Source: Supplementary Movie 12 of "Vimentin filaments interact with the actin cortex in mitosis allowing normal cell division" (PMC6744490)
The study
The authors express full-length vimentin or versions with the C-terminal tail cut to different lengths in cultured cells, and examine how vimentin is arranged and how cells go through mitosis. Full-length vimentin has 466 residues.

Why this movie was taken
It belongs to the series testing serial tail truncations. The cells are SW13/cl.2, a human adrenal carcinoma line without its own vimentin, transfected with vimentin(1-459), which lacks the last seven residues. The plasmid makes untagged vimentin plus a separate red protein (not shown). Single panel: live time-lapse overlay of DIC (grey) and green fluorescence. Green should be a small amount of GFP-tagged vimentin(1-459) added as tracer; this is inferred from the companion experiments. The paper does not identify the very bright green object at the bottom edge. The printed clock (h:min:s) runs from 0 to about 2 h 47 min; the stated interval for this type of recording is 15 min. No scale bar in the frames.

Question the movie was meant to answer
How does a cell with this shortened vimentin go through mitosis, and how is the vimentin distributed during it?

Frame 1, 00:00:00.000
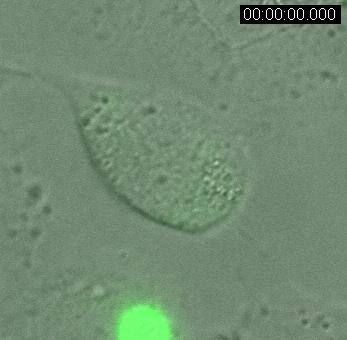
Vimentin is an intermediate filament protein: its rods pair into coiled coils that assemble into filaments, while the C-terminal tails project outward and can affect how filaments space themselves and contact other structures. In other cells, mitotic kinases such as CDK1, Aurora B and Plk1 phosphorylate vimentin so the network can be remodelled and divided between daughters, and vimentin can form a layer under the mitotic actin cortex. SW13/cl.2 cells make none of their own, so any vimentin network here must be built from the introduced vimentin(1-459). The experiment asks whether losing just seven tail residues alters vimentin's mitotic arrangement or the division itself.

The cell is still elongated, with one end drawn into a thin process, so it has not fully rounded up. Granules, probably vesicles or lipid droplets, crowd both ends, leaving a smoother middle that may hold the nucleus or an early spindle; without a DNA marker, late interphase and early mitosis cannot be separated. The presumed tracer is faint, slightly stronger near the two ends than in the middle, with no resolvable filaments or continuous cortical layer. The intensely fluorescent neighbour is unidentified, perhaps a rounded overexpressing or dying cell, and its glow says nothing about vimentin in this one.

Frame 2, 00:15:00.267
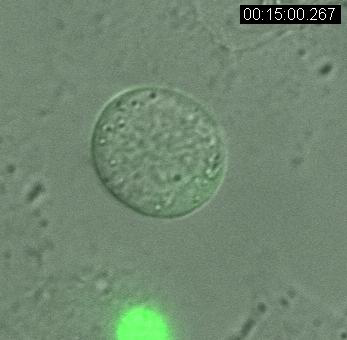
The cell has rounded up for mitosis: within one 15-minute interval it lost its thin process and tapered end and became almost spherical, with a sharp, smooth rim, though it is still slightly oval, roughly a tenth longer along its old long axis. In other cells, this happens as mitotic kinases loosen focal adhesions while RhoA-driven myosin tension and rising osmotic pressure stiffen the actin cortex, making room for the spindle. This cell can therefore round with vimentin lacking its last seven residues. The speed favours the earlier reading that it was already close to mitotic entry, and the remaining oval shape suggests rounding is not quite finished.

Granules that crowded the two ends now lie mostly around the periphery, surrounding a broad mottled centre that probably holds condensed chromosomes and an assembling spindle. No metaphase plate can be made out, so prometaphase is likely but unproven. The presumed vimentin tracer forms a diffuse patch on one side, where it was already stronger before rounding, rather than an even cortical layer. That may be inherited asymmetry, though weak tracer could hide a thin layer elsewhere.

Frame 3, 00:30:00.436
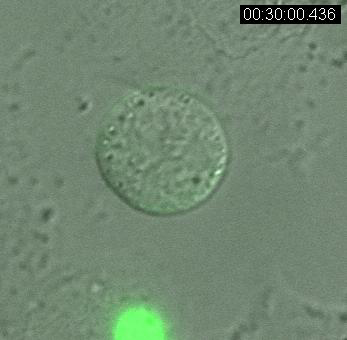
The cell stays in mitosis and has finished rounding: the slight oval shape has gone and its width has dropped by about 6%, with no elongation or furrow. It is presumably holding its cortical tension and pressure while the chromosomes are being attached and aligned. The larger granules are still mostly at the margin, around a finely mottled interior. That fits a spindle region excluding bulky organelles, but no metaphase plate is visible, so prometaphase and metaphase cannot be told apart.

The presumed vimentin(1-459) tracer is now less confined to one side. The earlier patch has weakened and shifted along the rim, and faint signal appears in short stretches of the opposite margin. This weakens the idea of a fixed inherited asymmetry and suggests vimentin is spreading toward the cell periphery, probably as mitotic phosphorylation loosens the network and its pieces collect near the actin cortex. The signal is still patchy, and a slight change of focus or cell rotation could also shift it, so a true cortical layer is not established.

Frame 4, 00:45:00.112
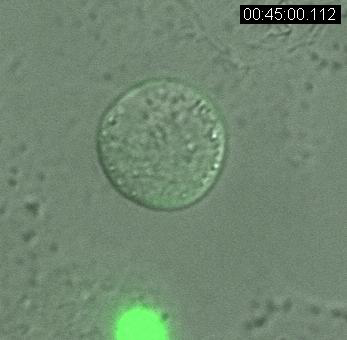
The cell is still held in mitosis, now round for at least 30 minutes with no elongation or furrow. That is no sign of trouble yet: in many cultured human cells, attaching and aligning chromosomes takes about this long, and the spindle checkpoint blocks anaphase until every kinetochore is attached. The cytoplasm keeps stirring, as granules now line one flank and gather under the upper margin, around a mottled interior where no metaphase plate can be made out.

The presumed vimentin(1-459) tracer still has its clearest patch as a crescent under the margin facing the bright neighbour. On the opposite margin the stretch at the upper left has faded, but signal along the upper-right rim is at least as strong as that stretch was, about twice the level of the cell interior. Vimentin at the far periphery has therefore moved rather than disappeared, so two pools on opposite sides now fit better than a single inherited one. Some of the change may come from focus or cell rotation, and a continuous cortical layer remains unproven.

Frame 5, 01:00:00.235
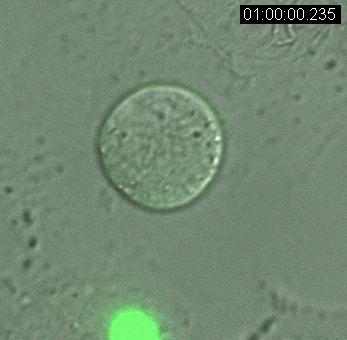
The cell is still held in mitosis, round for at least 45 minutes with no elongation or furrow, so anaphase has not visibly begun. The spindle checkpoint is probably still waiting for kinetochores to attach, though metaphase is also possible because no chromosome plate can be seen. This is on the long side but within the normal spread for cultured cancer cells, so it cannot yet be blamed on the shortened tail. The cortex still holds an even, smooth outline without blebs, which argues against the cell dying. Granules have redistributed, leaving the margin farthest from the bright neighbour more open, so the cytoplasm remains mobile.

The presumed vimentin(1-459) tracer keeps its clearest pool on the side facing that neighbour, with a weak trace along part of the opposite rim. Both were present 15 minutes ago, which supports a lasting asymmetric pool. The slightly sharper rim may reflect focus, and no continuous vimentin layer is resolved.

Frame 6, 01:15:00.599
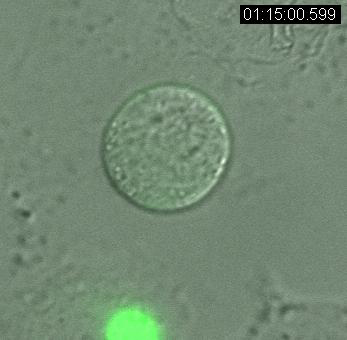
The cell remains in mitosis, now round for at least an hour with no elongation or furrow, so the wait before anaphase is becoming fairly long. The spindle checkpoint is probably still active, but one cell without a DNA marker cannot show whether chromosomes are misaligned or whether the shortened tail is involved. Its smooth outline shows that cortical tension still balances internal pressure. The outline is at most a few percent wider, which could be focus as easily as slight swelling or relaxation.

Small granules now line both flanks, and the larger ones that stood out above the centre are less distinct. A short dark bar lies off-centre, but it could be a granule or chromosomes and does not establish a metaphase plate.

The presumed vimentin(1-459) tracer keeps its pool on the side facing the bright neighbour, but the pool is weaker. The upper-right rim signal has persisted, and weak signal has returned at the upper left, so the half of the cell away from the neighbour now carries a nearly unbroken faint arc. This looks like a lasting peripheral fraction of uneven strength, not just transient patches, while the left flank stays too weak to close the ring.

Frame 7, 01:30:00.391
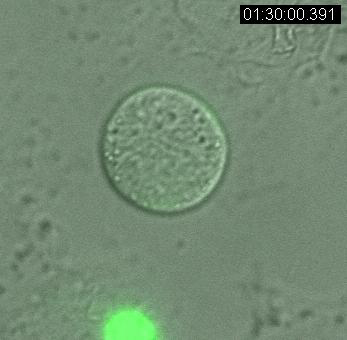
The cell is still held in mitosis, now round for at least 75 minutes with no elongation or furrow, so anaphase has not visibly begun. A checkpoint delay is becoming more plausible, but a single cell cannot tie it to the missing seven residues. The outline stays smooth and has not widened further, so the cortex is still balancing internal pressure and progressive swelling is unlikely.

The larger granules now sit mainly on two opposite flanks, with fine streaks running across the middle between them. This could reflect a spindle region keeping bulky organelles out, but the streaks may only be DIC texture. The short dark bar noted earlier is no longer recognisable, which weakens the idea that it was a metaphase plate.

The presumed vimentin(1-459) tracer keeps its pool facing the bright neighbour. On the opposite side the upper-right rim, marked continuously since 0:45, is now its strongest, almost three times the interior level, while the upper left has faded again. The far-side vimentin is therefore a stable arc whose ends fluctuate, probably lying near the actin cortex, but the left flank still shows no rim and the ring is not closed.

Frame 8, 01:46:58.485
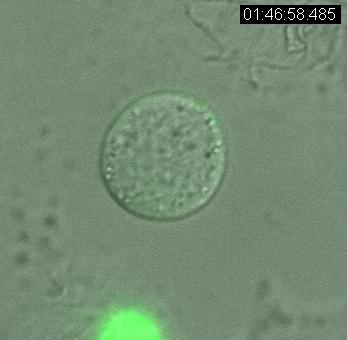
The cell is still held in mitosis, now round for at least 90 minutes with no furrow, so chromosome segregation has not visibly started. The spindle checkpoint probably remains unsatisfied, and the delay is getting harder to call ordinary, although one cell still cannot link it to the missing tail residues. The outline is as round and as wide as before despite a shift of focus, so the cell has neither begun to elongate nor lost cortical tension.

The larger granules hug the two flanks more tightly, around a finely mottled centre. The streaks seen there earlier have gone, so they were poor evidence for a spindle.

The presumed vimentin(1-459) tracer keeps its pool facing the bright neighbour, but the opposite rim signal now runs as a longer arc from upper left to upper right and has become the stronger of the two. Peripheral vimentin is therefore extensive on the far half of the cell, and the balance that favoured the inherited pool just after rounding has reversed. The arc sits slightly outside the visible outline, so a small offset between the two images or the focus shift may exaggerate it; the left flank remains weak and a closed cortical layer is not shown.

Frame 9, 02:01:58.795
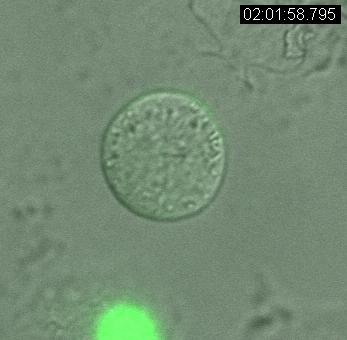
The cell is still held in mitosis, now round for at least 105 minutes, with no furrow and no lengthening. A prolonged checkpoint arrest is increasingly plausible, but its cause, including any role of the missing tail residues, cannot be read from one cell. The smooth, unblebbed rim still argues against death.

The granules have redistributed from the two flanks into a broad arc around the half of the cell away from the bright neighbour, some appearing drawn out radially. They may be lying along astral microtubules, though a focus change could give the same look. A short dark line near the centre resembles the earlier transient bar and is no firmer evidence for a metaphase plate.

The presumed vimentin(1-459) tracer is clearest along the upper-right rim, within an arc that still spans the far half of the cell, while the pool facing the neighbour has faded to little above the interior. The redistribution from the inherited pool to the far periphery has thus continued through the hold. A slow turn of the cell could contribute, but the arc has stayed in place as the pool faded. The left flank remains weak, so this is an arc rather than a closed cortical layer.

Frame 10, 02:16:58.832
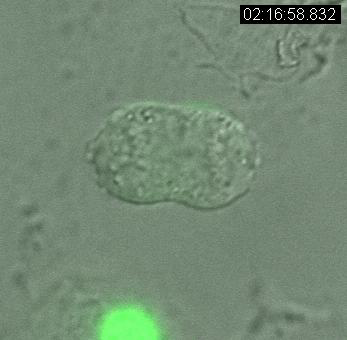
The cell has entered anaphase and begun cytokinesis, so the long mitotic hold was a delay of at least about 105 minutes, not a permanent arrest. Within 15 minutes it lengthened by roughly 40%, narrowed, and began to furrow at its middle, more deeply on the side facing the bright neighbour. The checkpoint was presumably satisfied, letting APC/C trigger chromatid separation while the spindle directed RhoA to build an equatorial actomyosin ring. Small bulges at both poles are probably blebs that relieve pressure as the equator contracts. Granules sit toward the two ends, leaving a smoother midzone; the chromosomes remain unseen. The earlier dark line lay along the present division axis, which argues against a metaphase plate unless the cell turned.

The presumed vimentin(1-459) tracer persists as a rim patch near the shallower side of the furrow and a diffuse pool near the deeper side. Some vimentin therefore remains around the equator, but no ring is resolved.

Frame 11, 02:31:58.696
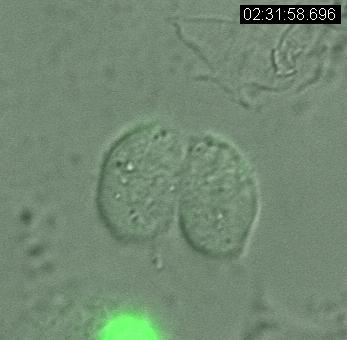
The cell has carried cytokinesis most of the way: within 15 minutes the shallow furrow has become a deep cleft between two daughters of similar size, so cells with this shortened vimentin can still build and contract an equatorial actomyosin ring. The boundary is sharp on the side facing the bright neighbour and a notch on the other, but blurred between them. A midbody is not visible, so the daughters are probably still joined and abscission cannot be judged.

The pair spans about the same length as before, but each daughter has broadened along the cleavage plane and pressed against its sister. This probably reflects relaxing mitotic tension, perhaps with early reattachment. The polar blebs have gone, suggesting the pressure imbalance has eased.

The presumed vimentin(1-459) tracer marks the upper outer margin of the left daughter and, more weakly, the outer flank of the right one. Both seem to inherit some, unevenly, with no clear enrichment in the cleft, so the earlier signal beside the furrow was probably not a lasting equatorial structure.

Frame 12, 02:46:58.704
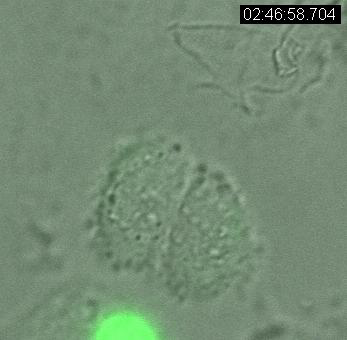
The daughters are probably leaving mitosis and starting to flatten back onto the substrate. Their smooth, high-contrast rims have become low, irregular, granule-lined margins, and the pair has shifted toward the bright neighbour with only a modest gain in area. As CDK1 activity falls, cells usually relax cortical tension and rebuild adhesions. A focus change adds to the softer edges, and early blebbing or damage cannot be fully excluded.

The deep cleft facing the neighbour has largely closed into a contact, while an interrupted boundary still runs between the two. This fits sisters pressing together, but without a membrane or midbody marker, neither abscission nor partial furrow regression can be judged.

The presumed vimentin(1-459) tracer remains on the outer margin of each daughter, away from their boundary, supporting inheritance by both. This cell therefore cleaved into two daughters after a long mitotic hold, during which vimentin moved from a one-sided pool to an arc along the far periphery without forming a resolved closed cortical layer; linking the delay to the missing seven residues needs many cells and full-length controls.

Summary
Vimentin has to be remodelled and shared out when a cell divides, while the actin cortex rounds the cell and then cleaves it. This SW13/cl.2 cell, whose only vimentin should be the introduced vimentin(1-459), was elongated at 0:00, almost spherical by 0:15 and fully rounded by 0:30. It stayed round and smooth-rimmed through 2:01:58, at least 107 minutes after rounding, with granules mostly at the periphery. Chromosomes were not visible, so the spindle checkpoint probably delayed anaphase, but this is inferred. By 2:16:58 the cell had lengthened by about 40%, furrowed and formed small polar bulges, probably pressure-relieving blebs. By 2:31:58 a deep cleft separated two similar-sized daughters. At 2:46:58 their outlines were low and irregular, probably because they were leaving mitosis and re-spreading, though focus also changed. The presumed vimentin tracer stayed weak but redistributed during the hold: the pool on one side, about twice as strong as the opposite periphery at 0:15, gave way to an arc along that opposite rim, which was the stronger by 1:46:58. Signal then marked the outer margins of both daughters.

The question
The movie answers this partly. The cell rounds (0:15), waits, then furrows (2:16:58) and forms two daughters (2:31:58), so losing seven tail residues did not prevent cleavage here; the authors list this cell as a normal division. Completion of abscission is not visible, and the cleft partly closes into a contact at 2:46:58. Vimentin is asymmetric: first a pool facing the bright neighbour, then, from 0:45 on, a persistent arc on the opposite rim that strengthens through 1:46:58. One flank stays at the interior level throughout, so a closed cortical layer is not resolved, but weak tracer, a small offset between fluorescence and outline, and a single focal plane cannot exclude one. Both daughters inherit some, unlike the authors' companion movie of another vimentin(1-459) cell, where a compact bright aggregate passes to one daughter only. The same truncation can therefore end either way, and how often needs counting.

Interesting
First, the cell stayed round for at least 107 minutes yet still divided. In companion movies, full-length vimentin cells stayed round for an hour or less, and the other vimentin(1-459) cell divided within about 30 minutes of rounding, so the delay belongs to this cell and need not follow from the truncation. Slow chromosome attachment, transfection stress or light damage could explain it; in RPE1 cells strong 488 nm light lengthened mitosis, but only from about 20 to 29 minutes (PMC10620154). The delay is fairly certain; its cause is not. Time many cells with full-length, truncated or no vimentin, using a DNA marker and an Mps1 inhibitor to test checkpoint dependence.

Second, the furrow cut deeper at first on the side with the diffuse vimentin pool (2:16:58). Uneven vimentin might alter local cortical stiffness, or spindle position and contact with the substrate might bias the furrow. The asymmetry is fairly clear; a link to vimentin is speculative. Image vimentin, myosin II and microtubules in 3D, and correlate the vimentin side with ingression across cells.

Third, granules repeatedly rearranged and some looked radially drawn out at 2:01:58. They may ride astral microtubules or be excluded by the spindle. Confidence is low because focus varied. Label lysosomes, lipid droplets and tubulin, then briefly depolymerise microtubules.

